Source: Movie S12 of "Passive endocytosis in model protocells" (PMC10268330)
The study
The authors use giant vesicles made of oleic acid/oleate as models of primitive cells. There are no living cells. They add oleate micelles (extra membrane material) together with a hyperosmotic shock (extra Na-bicine buffer), and test what this does to vesicle shape and to solutes inside and outside the vesicles.

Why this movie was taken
It shows a population of vesicles treated as in the paper's Figure 3. The starting vesicles contained calcein blue (blue). They were given a first stimulus (100 mM Na-bicine, 2.5 mM oleate) with 1 µM Cy5-labelled 28-mer DNA in the outside solution (magenta), and 1 h later a second, equal stimulus with 5 µM fluorescein-12-UTP (yellow). All three are water-soluble dyes or dye conjugates; no membrane dye is listed. One panel, colours overlaid, probably confocal. Scale bar 5 µm. No clock is printed and the frame interval is not given; it is not stated whether successive frames are times, focal depths or positions in the sample.

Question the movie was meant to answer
After the two stimuli, what do the vesicles across the population look like in size, colour and internal appearance?

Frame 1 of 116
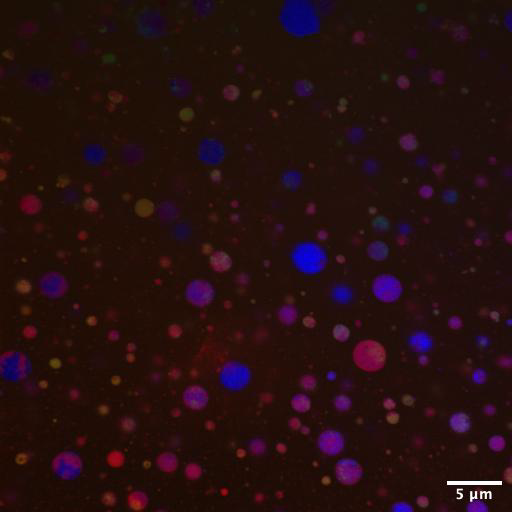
These protocells are giant vesicles, each a self-assembled oleic acid/oleate bilayer around an aqueous lumen, with no metabolism or proteins. Added micelles supply oleate that the bilayer can absorb, while hyperosmotic buffer draws water out. Together they leave too much membrane for the remaining volume, and such a membrane can fold inward, enclosing outside solution in internal compartments, much like endocytosis without machinery. The dyes test this history: calcein blue marks original contents, Cy5-DNA solution available from the first stimulus, and fluorescein-UTP solution available from the second.

Both stimuli are already over, and the population is strikingly mixed. Roundish vesicles range from under 1 µm to about 3.5 µm. Some large ones retain mainly calcein blue, many combine it with Cy5-DNA, others are dominated by DNA, and a smaller set, mostly small, carries strong fluorescein-UTP signal. A few larger vesicles hold calcein blue and DNA in separate patches, which suggests distinct internal compartments, although no membrane dye confirms walls between them. DNA signal inside many vesicles exceeds the dim surroundings, so it is not simply outside solution seen through them. Engulfment probably brought it in, but transient leakage, or new vesicles forming around outside solution, could also contribute.

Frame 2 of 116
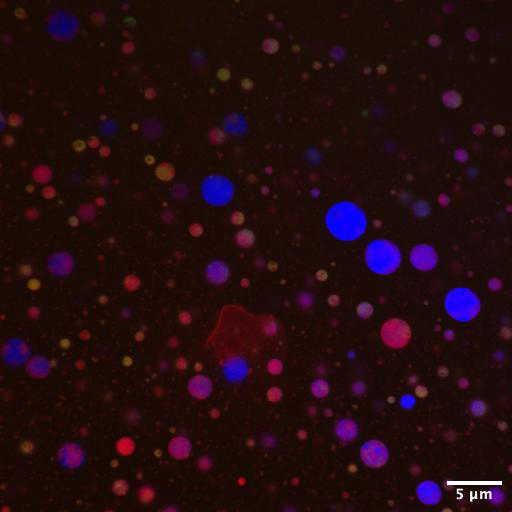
The protocells are keeping their separate mixtures of contents: many recognisable vesicles have shifted together, yet calcein-rich, DNA-rich and mixed ones stay distinct. The large DNA-rich sphere keeps its Cy5 signal, and a patchy calcein/DNA vesicle still shows separate regions. That fits sealed bilayers holding solutes apart, with internal boundaries in the patchy ones, though only over this unknown interval.

Their displacements differ, so the vesicles are probably carried by fluid flow, some faster than others. Two blurred calcein vesicles now appear sharp, larger and brighter, which reflects a change in their depth relative to the focal plane, not growth or calcein uptake.

A faint Cy5 haze now resolves into an irregular sheet with a brighter edge, beside a calcein vesicle that hardly moved. This may be a flaccid or collapsed vesicle, or a lipid patch stuck to the glass and holding DNA. Its small displacement favours attachment, but no collapse was seen.

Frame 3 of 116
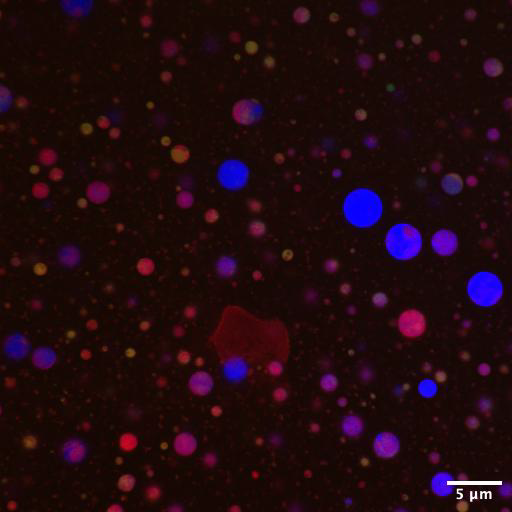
One of the large calcein-rich protocells now shows a small inner region near its edge with more Cy5-DNA and less calcein blue than the surrounding lumen. That fits a compartment of outside solution pinched off by inward folding, though a vesicle lying just above or below could look similar. The compartment probably entered the focal plane rather than forming now: other vesicles also change apparent diameter, with the DNA-rich sphere slightly smaller and a small calcein vesicle larger, so different depths are being sampled.

A DNA-rich vesicle and a calcein-rich one that lay side by side now overlap, yet their contents stay distinct. Contact or overlap in depth explains this better than fusion, which should mix the lumens.

The Cy5 sheet fills out while its upper edge stays put, so it is probably a flattened structure near the focal plane. Its small displacement was weaker evidence for attachment than I suggested, because several vesicles around it barely moved either.

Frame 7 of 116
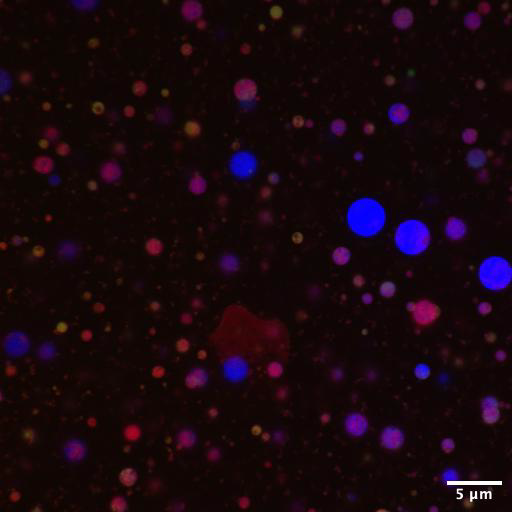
The protocells are still holding their contents apart, and the overlapping calcein-rich and DNA-rich pair has not fused. The DNA-rich member stays round and strongly Cy5-positive while its partner swings to another side and dims, as expected of two sealed vesicles at different depths. The DNA-rich region in the large calcein vesicle has shifted round to another edge and then stayed with its host as it drifted. This makes chance overlap less likely, though an enclosed compartment and a small vesicle attached outside both still fit. The big DNA-rich sphere likewise keeps a small companion at its rim, possibly adhering.

A small calcein-bright vesicle fades and blurs as its neighbour sharpens. This is probably a changing focal depth, not leakage or transfer of calcein.

The drifting vesicles slow smoothly, from about 1 µm per frame to about 0.3, as expected of a current dying away after the sample was set up. That makes successive frames successive moments, not separate positions. The Cy5 sheet and the calcein vesicle beside it stay fixed while many vesicles move about 1–2.5 µm, so the case for attachment, which I had weakened, is stronger again.

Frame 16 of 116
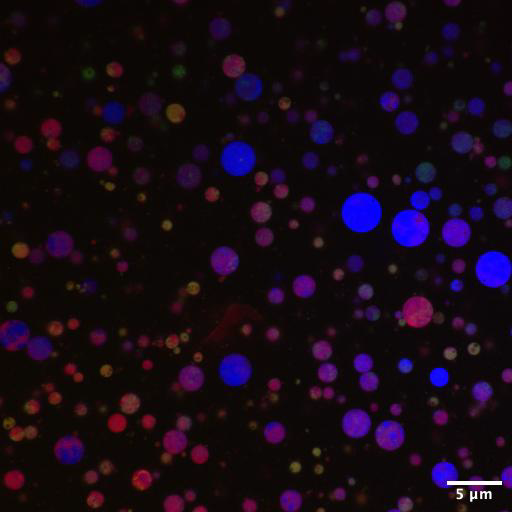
The protocells are keeping their solutes apart, with no sign of bursting, fusion or new vesicle formation. Most first fade and narrow, and the big DNA-rich sphere shrinks to a blur; then it and many others abruptly return broad and sharp near their old positions. Such rapid, shared recovery is best explained by the focus moving to one edge of the layer and being brought back. The weak drift continues unbroken through the jump, so this looks like refocusing within one recording. The apparent gain in vesicles is therefore not growth or division.

Broader sections strengthen the case for compartments. In the large calcein-rich vesicle, the DNA-rich region now lies inside the rim, favouring enclosure over outside attachment, though overlap in depth remains possible. Other calcein vesicles contain several DNA patches, and the DNA-rich sphere is grainy with small ring-like features, probably internal vesicles.

The Cy5 sheet stays filled as vesicles fade, then shrinks to a faint band when they return. It probably lies at that edge, perhaps on glass, and did not visibly disassemble.

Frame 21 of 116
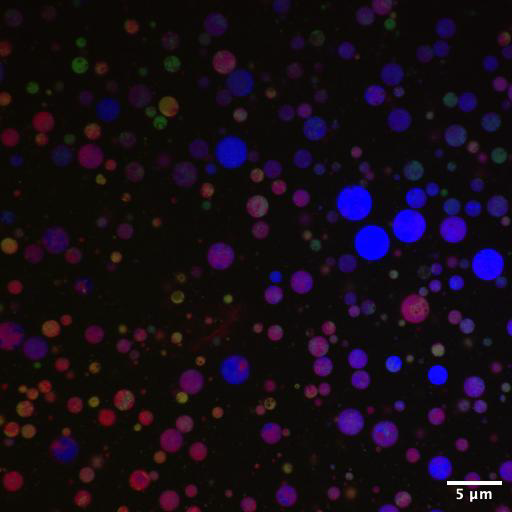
The protocells still hold their separate contents, and the large calcein-rich vesicle that joins the cluster has probably moved into the focal plane rather than formed there. It starts as a small blurred spot, becomes a broad disc one frame later, then stays about 3 µm wide, as expected when a sphere is cut first near its pole. Its large neighbours narrow together by 10–20%; a changing section explains both better than growth beside osmotic shrinkage.

The DNA-rich region in one calcein vesicle disappears within two frames, while another calcein vesicle reveals one just inside its rim that persists. Their hosts stay calcein-rich, so these DNA pockets are probably local compartments sampled at different depths, not DNA released or taken up now. The DNA-rich sphere shows its small rings more clearly, supporting internal vesicles.

More small fluorescein-UTP-rich vesicles come into view, several with little calcein or Cy5. They may have formed around second-stimulus solution, though Cy5-DNA should still have been present outside unless diluted or removed. The Cy5 sheet thins to a streak.

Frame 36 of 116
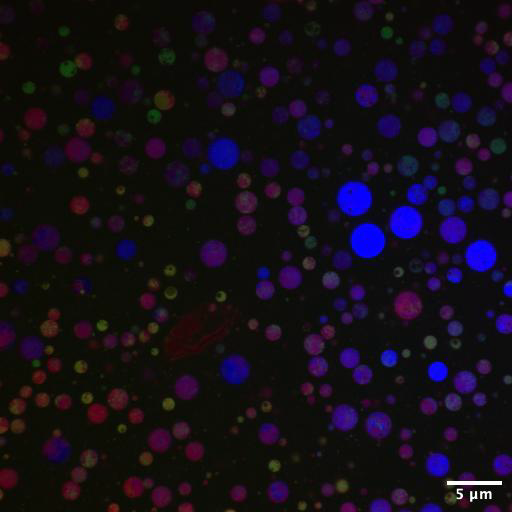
The protocells show compartments inside compartments more clearly, and one seems to carry a record of both stimuli. In a vesicle about 1.8 µm wide, Cy5-DNA fills the whole outline, but fluorescein-UTP stops at a sharp boundary, leaving a DNA-bearing lobe with much less UTP. UTP came only with the second stimulus, so the two parts probably trapped solution at different times, although two stacked vesicles could look alike.

Several small UTP-bearing vesicles have an off-centre void, leaving crescents or rings of dye, and two of the brightest calcein vesicles show tiny dark spots. These may be dye-poor internal vesicles or lipid droplets.

The DNA pocket I described as persisting fades out over several frames, and the DNA-rich sphere loses its rings, while large vesicles hold their widths. A focus shift should change those widths too, so the inclusions probably moved or turned within their hosts. Cy5 and calcein also fall smoothly by about 15–25% in steady vesicles, more like photobleaching than leakage. The Cy5 sheet spreads from a streak into a wrinkled oval about 7 µm long, so it probably settled or unfolded itself while retaining DNA.

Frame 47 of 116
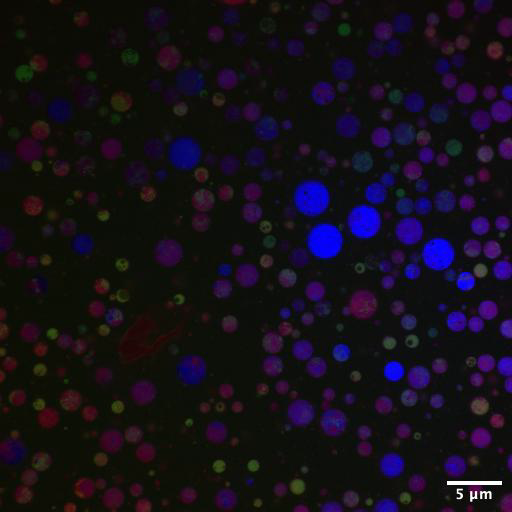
The protocells hold their contents and their arrangement: neighbours barely move relative to one another, with no visible fusion or bursting. Late in the interval vesicles and Cy5 sheet alike jump about 4 µm together, which points to a moved field of view rather than flow. Vesicles appearing at the trailing side were therefore probably already there.

Internal structure shows more change. The calcein-rich vesicle beside the sheet, whose DNA pocket had faded, again shows a small DNA-rich patch near its rim. Its own width and those of its neighbours stay constant, so the pocket probably moved or turned back into the plane within its host; fresh uptake is unlikely, since the rest of the lumen stays calcein-rich. In one small fluorescein-UTP-bearing vesicle, the void grows clearer and reaches roughly 0.5 µm across. It stays within the same host through the interval, so it is a stable inclusion, either a dye-poor internal vesicle or a lipid droplet. The vesicle with separate UTP-rich and DNA-only parts keeps its sharp boundary.

Cy5 keeps fading slowly in vesicles of unchanged width, again fitting bleaching. The sheet loses some of its strands, and may be flattening further.

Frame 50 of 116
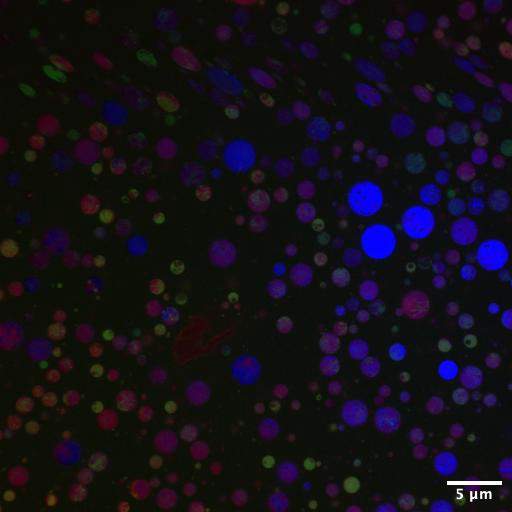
The protocells do not appear to change here. Their bilayers still keep calcein, DNA and UTP mixtures apart, with no visible fusion, bursting or division. Neighbours shift together by about 5 µm while keeping their arrangement, now in the opposite direction to the jump just before, so the field has simply been moved back and slightly beyond. The vesicles entering on the trailing side, including large calcein/DNA-mixed ones, were therefore most likely already present.

The vesicles that look stretched are probably not deforming. Large and small ones of every content are slanted alike within one sharp band, while vesicles beyond it stay round. An earlier band elsewhere was round again one frame later. A field moving during line-by-line scanning explains this better than flow or osmotic flattening, so these ovals say nothing about excess membrane.

The inclusions travel with their hosts: the void in the fluorescein-UTP-bearing vesicle and the DNA-rich patch in the calcein vesicle beside the sheet both persist. This supports a stable association, although vesicle or droplet remains unresolved for the void.

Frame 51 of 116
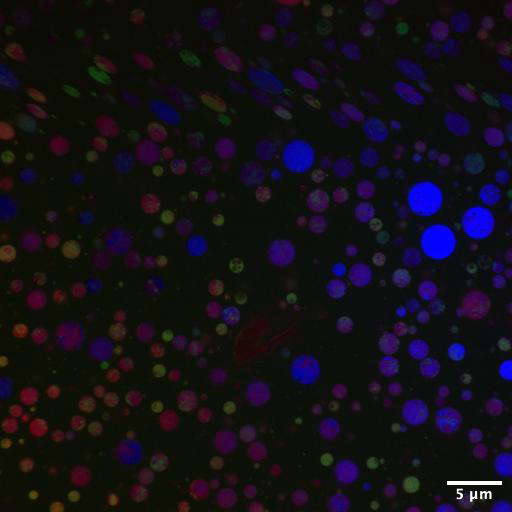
The protocells are still keeping their contents sealed, and most of this change comes from the field sliding about 5.5 µm, not from the vesicles. One calcein vesicle that was round in the previous frame is now slanted, along with its neighbours in the widened band, and vesicles above the band shifted less (about 4 µm) than those below. This strengthens the case for movement during scanning over osmotic flattening.

Inclusions remain with their hosts: the calcein vesicle beside the sheet keeps its DNA patch, and several fluorescein-UTP-bearing vesicles keep their voids. Voids that survive such a shift are real contents of those vesicles, though droplets remain possible.

Vesicles entering at the trailing side are mostly small and rich in DNA or DNA plus UTP. Part of their stronger Cy5 may simply be that they were spared the bleaching of the long-watched field. Several calcein-bearing vesicles crossing the field gain about a quarter in calcein signal at unchanged width, while their Cy5, like that of the DNA-rich sphere, hardly changes. Uneven calcein detection explains this better than uptake or leakage, so I would trust calcein differences between neighbours more than differences across the field.

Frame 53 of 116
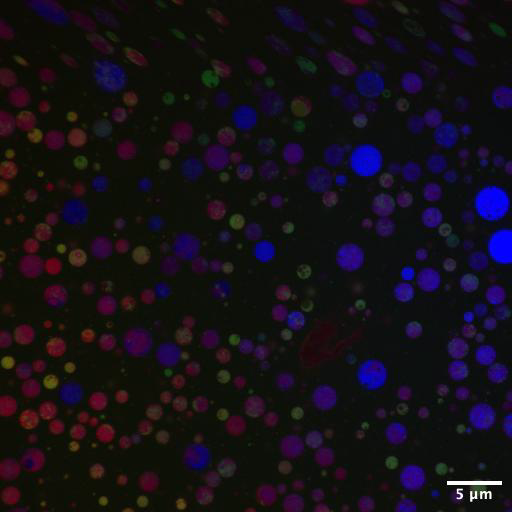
The protocells' membranes are mostly not under the strain their slanted outlines suggested: once the field pauses, the slanted calcein-, DNA- and UTP-bearing vesicles all become round, and a new slanted band appears only when the field slides again by about 6 µm. An osmotically flattened vesicle would not round up and deform in step with field movement, so this confirms the scanning explanation. The DNA-rich sphere and one bright calcein vesicle have left the view; they did not burst.

A DNA-rich vesicle newly in view carries a small calcein-rich spot near one edge, the reverse of the earlier DNA pockets. It could be original lumen held in an internal vesicle, with Cy5-DNA around it, but a small calcein vesicle overlapping in depth would look similar. One UTP-bearing vesicle keeps several dark voids throughout, so a single host can hold multiple stable inclusions, whether internal vesicles or lipid droplets.

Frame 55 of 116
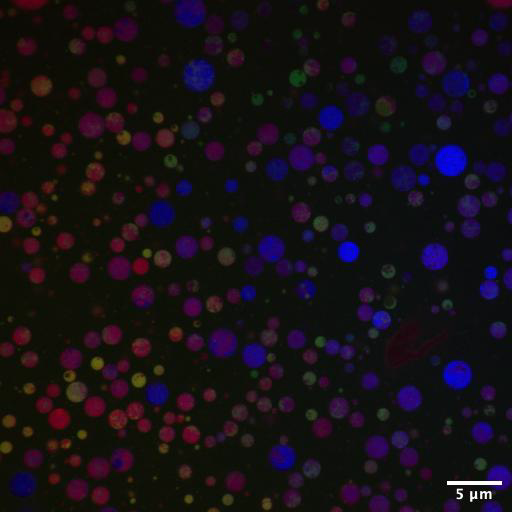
The protocells are keeping their separate contents and, once the field stops sliding, those briefly slanted are round again. The view has moved by about 8 µm, so the two brightest calcein vesicles left it rather than bursting.

The DNA-rich vesicle keeps its calcein-rich spot near the same edge, and several fluorescein-UTP-bearing vesicles keep their dark voids. Unchanged positions within each host show no mixing over this short interval. They do not prove enclosure, because a moving field carries overlapping neighbours together too.

Newly visible vesicles repeat the mixture: DNA-rich ones, a grainy one combining several dyes, and a few dominated by calcein blue. These last lie among DNA-rich neighbours, so uneven detection across the field cannot by itself explain the difference. They probably kept most of their original lumen while their neighbours gained DNA or arose differently. Some small calcein vesicles brighten as they cross the field without clearly growing, again fitting uneven detection rather than calcein uptake.

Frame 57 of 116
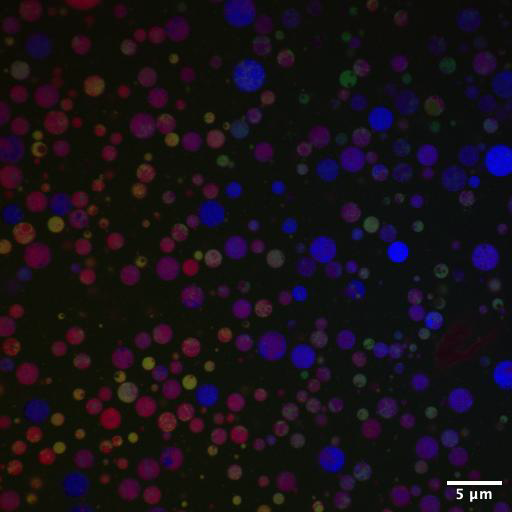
The protocells mostly hold steady, but one vesicle entering view gives a clearer picture of nesting. This DNA-rich vesicle, about 2 µm wide and also carrying fluorescein-UTP signal, contains a smaller round body with its own outline. The inner body looks rich in Cy5-DNA rather than dark, so an internal vesicle holding solution explains it better than a lipid droplet, and it keeps its place over two frames. Inward folding could produce this, although overlap in depth is not excluded. A nearby UTP-bearing vesicle instead has an off-centre void, so inclusions differ in content between hosts.

The DNA-rich vesicle with the calcein spot keeps it as the field slides about 4.5 µm, and vesicles slanted midway are round again.

A UTP-bearing crescent dims while small vesicles sharpen. Larger neighbours keep their widths, so these vesicles probably shifted in depth individually; leakage or budding is not needed to explain it. More calcein-dominated vesicles enter among DNA-rich ones, reinforcing that neighbours differ in how much original lumen they retain.

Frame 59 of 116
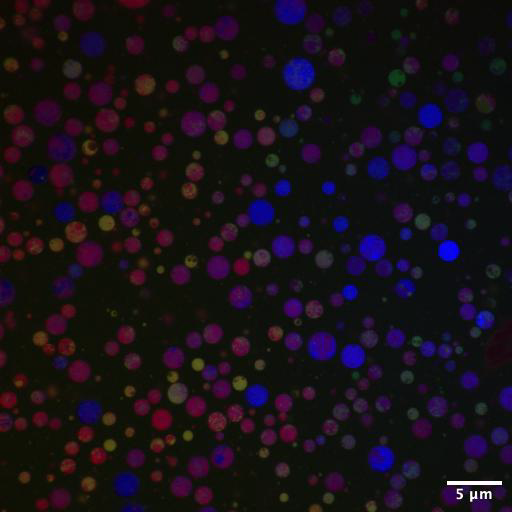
The protocells still hold their mixtures apart as the field slides about 4.5 µm, and those slanted midway are round again, so there is no sign of fusion or leakage. The DNA-rich vesicle keeps its calcein-rich spot, and one fluorescein-UTP-bearing vesicle keeps its off-centre void, leaving the same crescent of dye. These inclusions are stable parts of the scene, though their enclosure is still unproven.

The nested body I described in the DNA-rich vesicle with UTP signal has lost its clear outline, and its host now looks grainy. Its inner vesicle may have left the focal plane, but the case for nesting there is weaker than I suggested. Fine texture needs similar caution: a large mixed vesicle develops straight Cy5 streaks, more likely an imaging effect than stacked membranes.

A dim calcein vesicle entering view has a dark region and a tiny bright spot, perhaps an internal vesicle or lipid droplet.

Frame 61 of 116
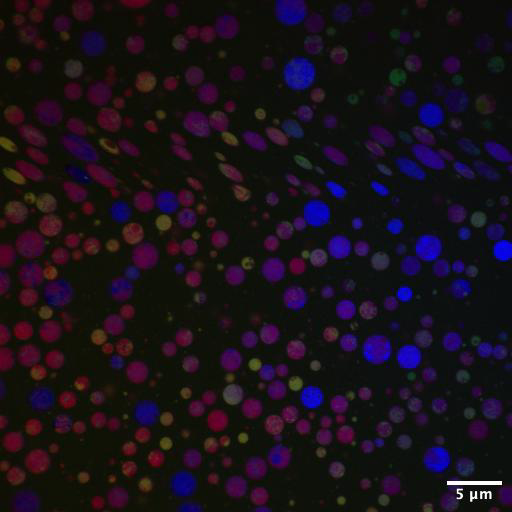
The protocells show no sign of remodelling: their bilayers still keep calcein, DNA and UTP mixtures apart. They are nearly unchanged until the field slides again. Vesicles above the slanted band then stay in place while those below shift about 5 µm, so the band records a move begun partway through a scan, not osmotic flattening. The Cy5 sheet and its calcein neighbour slid out of view; neither was seen to break up.

The DNA-rich vesicle keeps its calcein spot, and UTP-bearing vesicles keep their voids, even where one is slanted with its host. In the large mixed vesicle, the straight Cy5 streaks soften into patches, supporting an imaging effect. Its DNA-rich centre and more calcein-rich edge remain, however, so part of that pattern may be a real compartment.

Another calcein vesicle, about 2.5 µm wide and now wholly in view, holds several DNA-rich patches. That resembles repeated infolding or several trapped internal vesicles, though overlap in depth is possible.

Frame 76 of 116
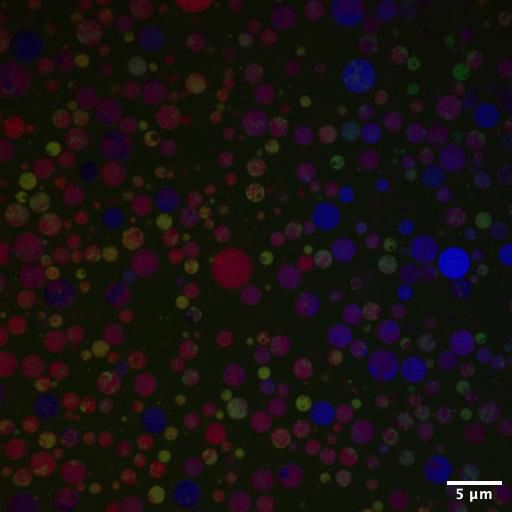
The protocells still keep their contents apart, and the conspicuous newcomers are probably intact vesicles settling into the layer. A calcein-rich vesicle widens from about 1.4 to 2.8 µm over five frames and then holds, while its neighbours keep their widths to within a few percent. It therefore moved through the focal plane itself; a shift of focus would have resized its neighbours too. A uniformly DNA-rich sphere, about 3.6 µm wide, then appears in a gap within one frame, perhaps across a pause in recording. Neither shows a visible fusion partner.

Earlier, nearly all vesicles narrow together by about a tenth and recover two frames later; one calcein vesicle briefly shows dark spots at the same time. That shared dip is what a real focus shift looks like, and it places those inclusions at particular depths.

Vesicles above the old slanted band have caught up by about 5 µm and are round, confirming a move begun mid-scan. UTP-bearing vesicles keep their voids, and the DNA-rich vesicle keeps its calcein spot.

Finally, calcein signal drops abruptly to a little over half in vesicles and also falls in the background, while Cy5 and UTP are unchanged. That is a changed calcein setting, not leakage.

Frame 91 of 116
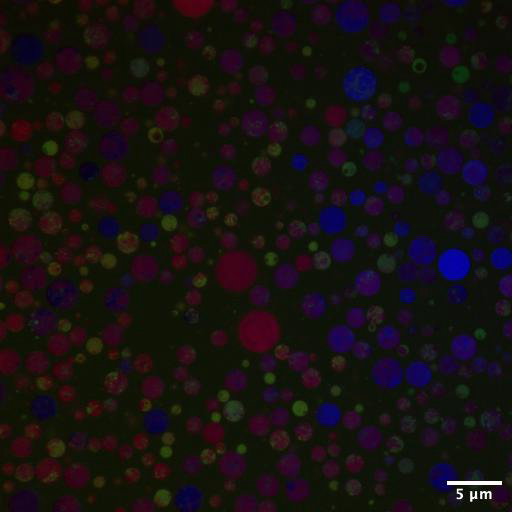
The protocells still keep their contents apart, and a second large DNA-rich sphere probably settles into the focal plane beside the first. It starts as a faint blur, widens within about five frames and then holds near 3.8 µm, while the first sphere next to it stays at 3.6 µm throughout. Only the newcomer changes, so it moved in depth itself; it neither pushes neighbours away nor consumes one, which argues against growth or fusion. A calcein/DNA-mixed vesicle about 2.4 µm wide fills another gap the same way; its early bright spots fade into a smoother, patchy lumen, as expected if small inclusions lie near one pole.

Inclusions in fluorescein-UTP-bearing vesicles change while the layer stays steady. One host loses several dark voids while staying in place, whereas another that had an off-centre void now shows a thin ring of dye around a dark interior. These bodies probably move or turn within their hosts; whether they are dye-poor internal vesicles or lipid droplets stays open.

The DNA-rich vesicle still keeps its calcein spot. The first DNA-rich sphere loses about a fifth of its Cy5 signal at constant width, and many DNA-rich vesicles dim likewise, which fits photobleaching better than DNA loss.

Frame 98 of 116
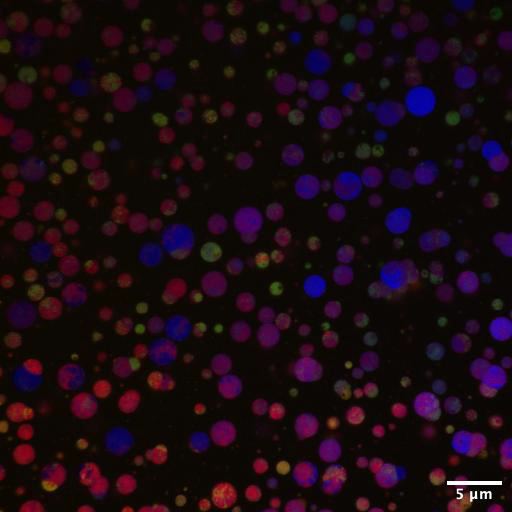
A renewed current sweeps the protocells along together, replacing most of the field, yet lumens still do not mix. Vesicles travel about 11–12 µm, fastest near 3 µm per frame and slowing to about 1.3, as expected of flow dying away after a disturbance. The arrivals carry about half as much Cy5 signal again as the vesicles seen before at the same side of the field. They had not been under illumination, so this fits bleaching of the old field better than a different DNA content.

The layer looks more crowded and paired. Calcein-rich vesicles overlap DNA-rich or mixed ones, and one pair that was barely touching overlaps a frame later without blending. This fits sealed bilayers passing at different depths or adhering; some caps on calcein vesicles could instead be internal compartments.

The two large DNA-rich spheres dim and narrow as the current starts, until only a faint trace is left. With no debris or burst of Cy5 around them, leaving the focal plane explains this better than rupture. A calcein vesicle about 3 µm wide, with a paler cap, appears within one frame, too abruptly for growth. A faint haze beside another calcein vesicle resolves into a clump of vesicles in diffuse Cy5-rich material, probably an aggregate or lipid deposit.

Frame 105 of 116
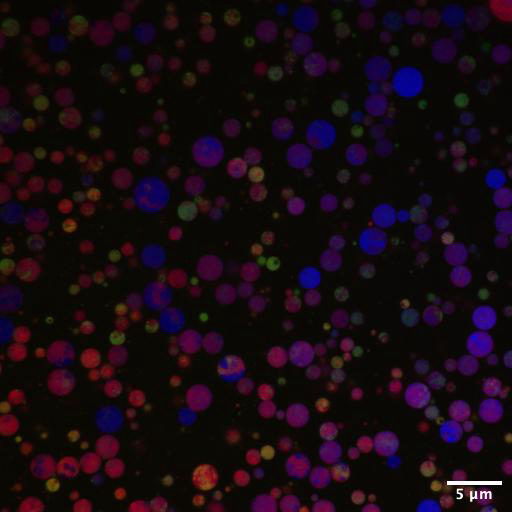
The protocells' overlapping pairs are coming apart into intact vesicles, so those overlaps were not fusion. A calcein-rich vesicle and its mixed partner shift from overlapping to nearly touching without blending, and the dim cap on another mixed vesicle separates as a small vesicle of its own. For these pairs, this corrects my suggestion of internal compartments and argues against firm adhesion.

One calcein vesicle, about 2 µm wide, stops abruptly. The current had carried it nearly 9 µm over the few frames before, but now it stays within 0.4 µm while most vesicles around it drift about 2–5 µm. Its larger calcein neighbour moves on and ends about 6 µm away. Such sudden arrest suggests that its membrane touched and stuck to the glass, though the contact itself is not visible. Weak flow probably carries the others at different heights at different speeds.

A newly visible vesicle reaches about 2.5 µm and shows sharply bounded calcein-rich and DNA-rich regions. Several compartments inside one host would explain it, though stacked vesicles remain possible. The Cy5-rich haze fades while its calcein neighbour stays bright, probably because it left focus. Several UTP-bearing vesicles keep their voids.

